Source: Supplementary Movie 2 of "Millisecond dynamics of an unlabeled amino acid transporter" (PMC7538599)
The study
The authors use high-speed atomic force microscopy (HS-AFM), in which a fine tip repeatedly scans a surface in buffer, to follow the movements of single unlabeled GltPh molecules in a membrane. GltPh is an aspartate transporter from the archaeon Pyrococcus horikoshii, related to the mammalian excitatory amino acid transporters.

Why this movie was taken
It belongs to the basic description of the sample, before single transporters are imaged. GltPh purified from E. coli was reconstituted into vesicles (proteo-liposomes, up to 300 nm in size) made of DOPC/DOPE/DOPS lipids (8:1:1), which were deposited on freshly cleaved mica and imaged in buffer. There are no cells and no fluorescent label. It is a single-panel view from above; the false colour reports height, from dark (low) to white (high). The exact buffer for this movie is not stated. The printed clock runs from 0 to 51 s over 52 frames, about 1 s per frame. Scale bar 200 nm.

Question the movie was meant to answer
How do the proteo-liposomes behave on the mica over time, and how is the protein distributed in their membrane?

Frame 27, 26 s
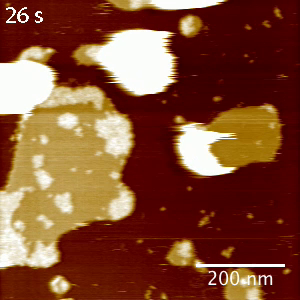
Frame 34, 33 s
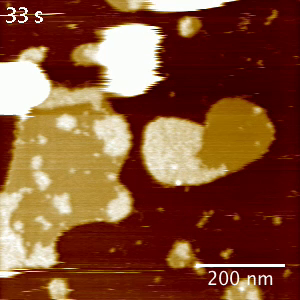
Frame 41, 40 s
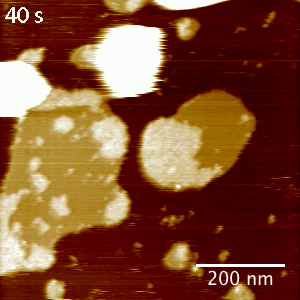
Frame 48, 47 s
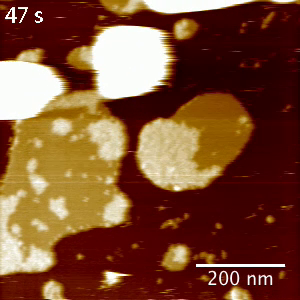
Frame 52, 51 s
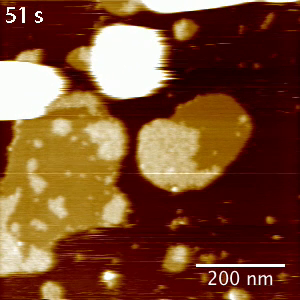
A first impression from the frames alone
The packed region's edge turns from smooth to serrated where fluid lipid wets it. Seen: at 30-33 s the upper edge of the raised, grainy region is a clean line facing bare mica. Smooth bilayer fills the notch at 34-36 s. From about 36 s the stretch now bordered by lipid carries small finger-like projections that persist to 51 s, while the parts still facing mica stay smooth. Inference: a free membrane edge costs much more energy than the packed/lipid border, so wetting lets the border roughen, or lets molecules begin to detach. The notes mention roughening but not that it is confined to the wetted stretch. If correct, one object gives a comparison of free-edge tension with GltPh-domain line tension.

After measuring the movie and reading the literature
One protein-sized bump, not a serrated edge
When smooth lipid filled the notch beside a tightly packed island of transporter proteins, one bump about the size of a single transporter trimer appeared on the island's newly covered edge and stayed, but the rest of that edge did not become serrated, and the one comparable edge in a second movie stayed smooth when lipid covered it.

The tests this claim needs came out against it or cannot be run. Roughness outside the single finger does not rise lastingly; the one clean wetting event in another movie shows no roughening; raw heights and retrace images are not available.

GltPh transporters in this sample crowd into dense islands within fluid lipid. The first reader saw one island's upper edge turn from smooth to serrated where lipid covered it, and proposed that replacing a costly bare edge with a cheap protein/lipid border lets it roughen.

The sequence is real. The edge faces mica and is clean in frames 31-34; lipid arrives in frames 35-36; a projection appears between frames 36 and 37 and lasts to the end. Its core jumps from 0.19 to 0.55 of the lipid-to-protein step.

But it is one finger, about 9 nm across, the size of one trimer. Edge residual goes from 0.35 px facing mica to 1.31 px after frame 37; with the finger left out it is 0.31, 0.49 as lipid arrives, then 0.43 px, and two other height levels agree. That is not serration. Tip broadening does not explain the finger, because it is absent from the already wetted edge in frames 35-36.

Nor is wetting shown to be the cause. The island's right border faces lipid from the start and is about as smooth as its mica-facing left edge. The lower tooth bends in frames 34-37, and level changes as large as the finger's occur at many border sites in frames 32-38, mica-facing sides included. In Movie 1 a packed wedge faces mica until lipid fills in by about frame 54; its residual is 0.40-0.89 px before and 0.37-0.92 px for 12 s after. A second Movie 1 edge becomes lobed on wetting, but a bursting vesicle brings protein to it, so it decides nothing. In favour of the idea, lipid-facing borders are rougher in 8 of 8 pooled frames, though shape biases that measure and the frames share patches.

What is seen is one trimer-sized bump, once. That it is GltPh, where it came from, and why it appeared are untested. I favour a local rearrangement in a membrane still settling, with a particle swept in by lipid as the main rival.

The parts of the source paper I read, with Figs 1 and 2, say nothing on border shape; Fig. S2 could be read only by legend. A later FocA study describes associations, dissociations and rearrangements after lipid fuses with clusters, and extracts line tension from contours. The kind of event is known, and this one yields no comparison of tensions.

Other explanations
1. Wetting removes the free-edge penalty and the border roughens (first reader; about 8%). FOR: the stretch was smooth facing mica; pooled residuals are larger on lipid-facing than mica-facing borders in 8 of 8 frames measured (1.21-1.48 against 0.72-1.29 px), though these are 8 frames of a few patches, not 8 independent patches, and lobes and shape bias the measure. AGAINST: outside the finger there is no sustained roughening; the right border, facing lipid throughout, is about as smooth (0.54-1.03 px) as the mica-facing left edge (0.52-0.81 px); the clean Movie 1 event is negative.
2. A particle carried by the lipid front or already on the mica lodges at the border (about 25%). FOR: specks of intermediate height ride the lipid rim in frames 31-34 and one stays near the corner. AGAINST: none is seen at the finger site in frames 35-36; it does not by itself explain the flank recession.
3. Tip broadening hides structure against the deep mica step (about 5%). AGAINST: the finger is absent in frames 35-36, when the site is already covered by lipid, and one upper height level was used throughout.
4. Tip pushing at frame 36-37 (about 7%). Not excluded, as no retrace image exists. Plain scan noise is excluded by persistence over 16 frames.

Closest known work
PMC12412613 (opened; Small Sci. 2025). SAME: HS-AFM of clustered membrane protein (FocA) spread on mica, with lipid bilayer then fusing up to the clusters; it reports protein associations, dissociations and rearrangements afterwards, tracks contours and derives line tension from boundary fluctuations (494 kBT/nm in E. coli lipid, 5.6 at 10% E. coli lipid; clusters dissociate in one condition). DIFFERS: FocA, not GltPh; lipid added as empty vesicles; the passages read do not compare mica-facing with lipid-facing stretches of one cluster. LEFT AS NEW: only one trimer-sized event, in GltPh, timed to 1-2 s after lipid contact.
PMC7538599 (source, opened): same sample, fusion and packing, no border changes.
PMC9097520 (abstract only): patch-edge stability of lipid and polymer membranes, no protein.

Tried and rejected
1. My first finger-excluded roughness gave 1.3-1.8 px in frames 34, 37-40 and 43 because tracing failed at the corner (x 200-201). Redone on x 178-198 at three levels; the failures vanish and no sustained rise remains outside the finger.
2. A first change detector missed the visible finger, so its blanks are not evidence; a looser one finds it at (119,186).
3. The first fit to the Movie 1 wedge edge failed at end columns and was redone on x 100-117.
4. Peak height in a box round the finger included the packed region; replaced by a core-pixel measure.
5. Movie 1, frame 22: lower border becomes lobed on wetting, but a bursting vesicle delivers protein there at the same moment. Not counted for or against.
6. Domain area drifts with display level and was not used.
7. The jump map can include mica-edge and alignment effects; it shows only that changes as large are common.
NOT POSSIBLE: raw height data, retrace images, single-trimer resolution.

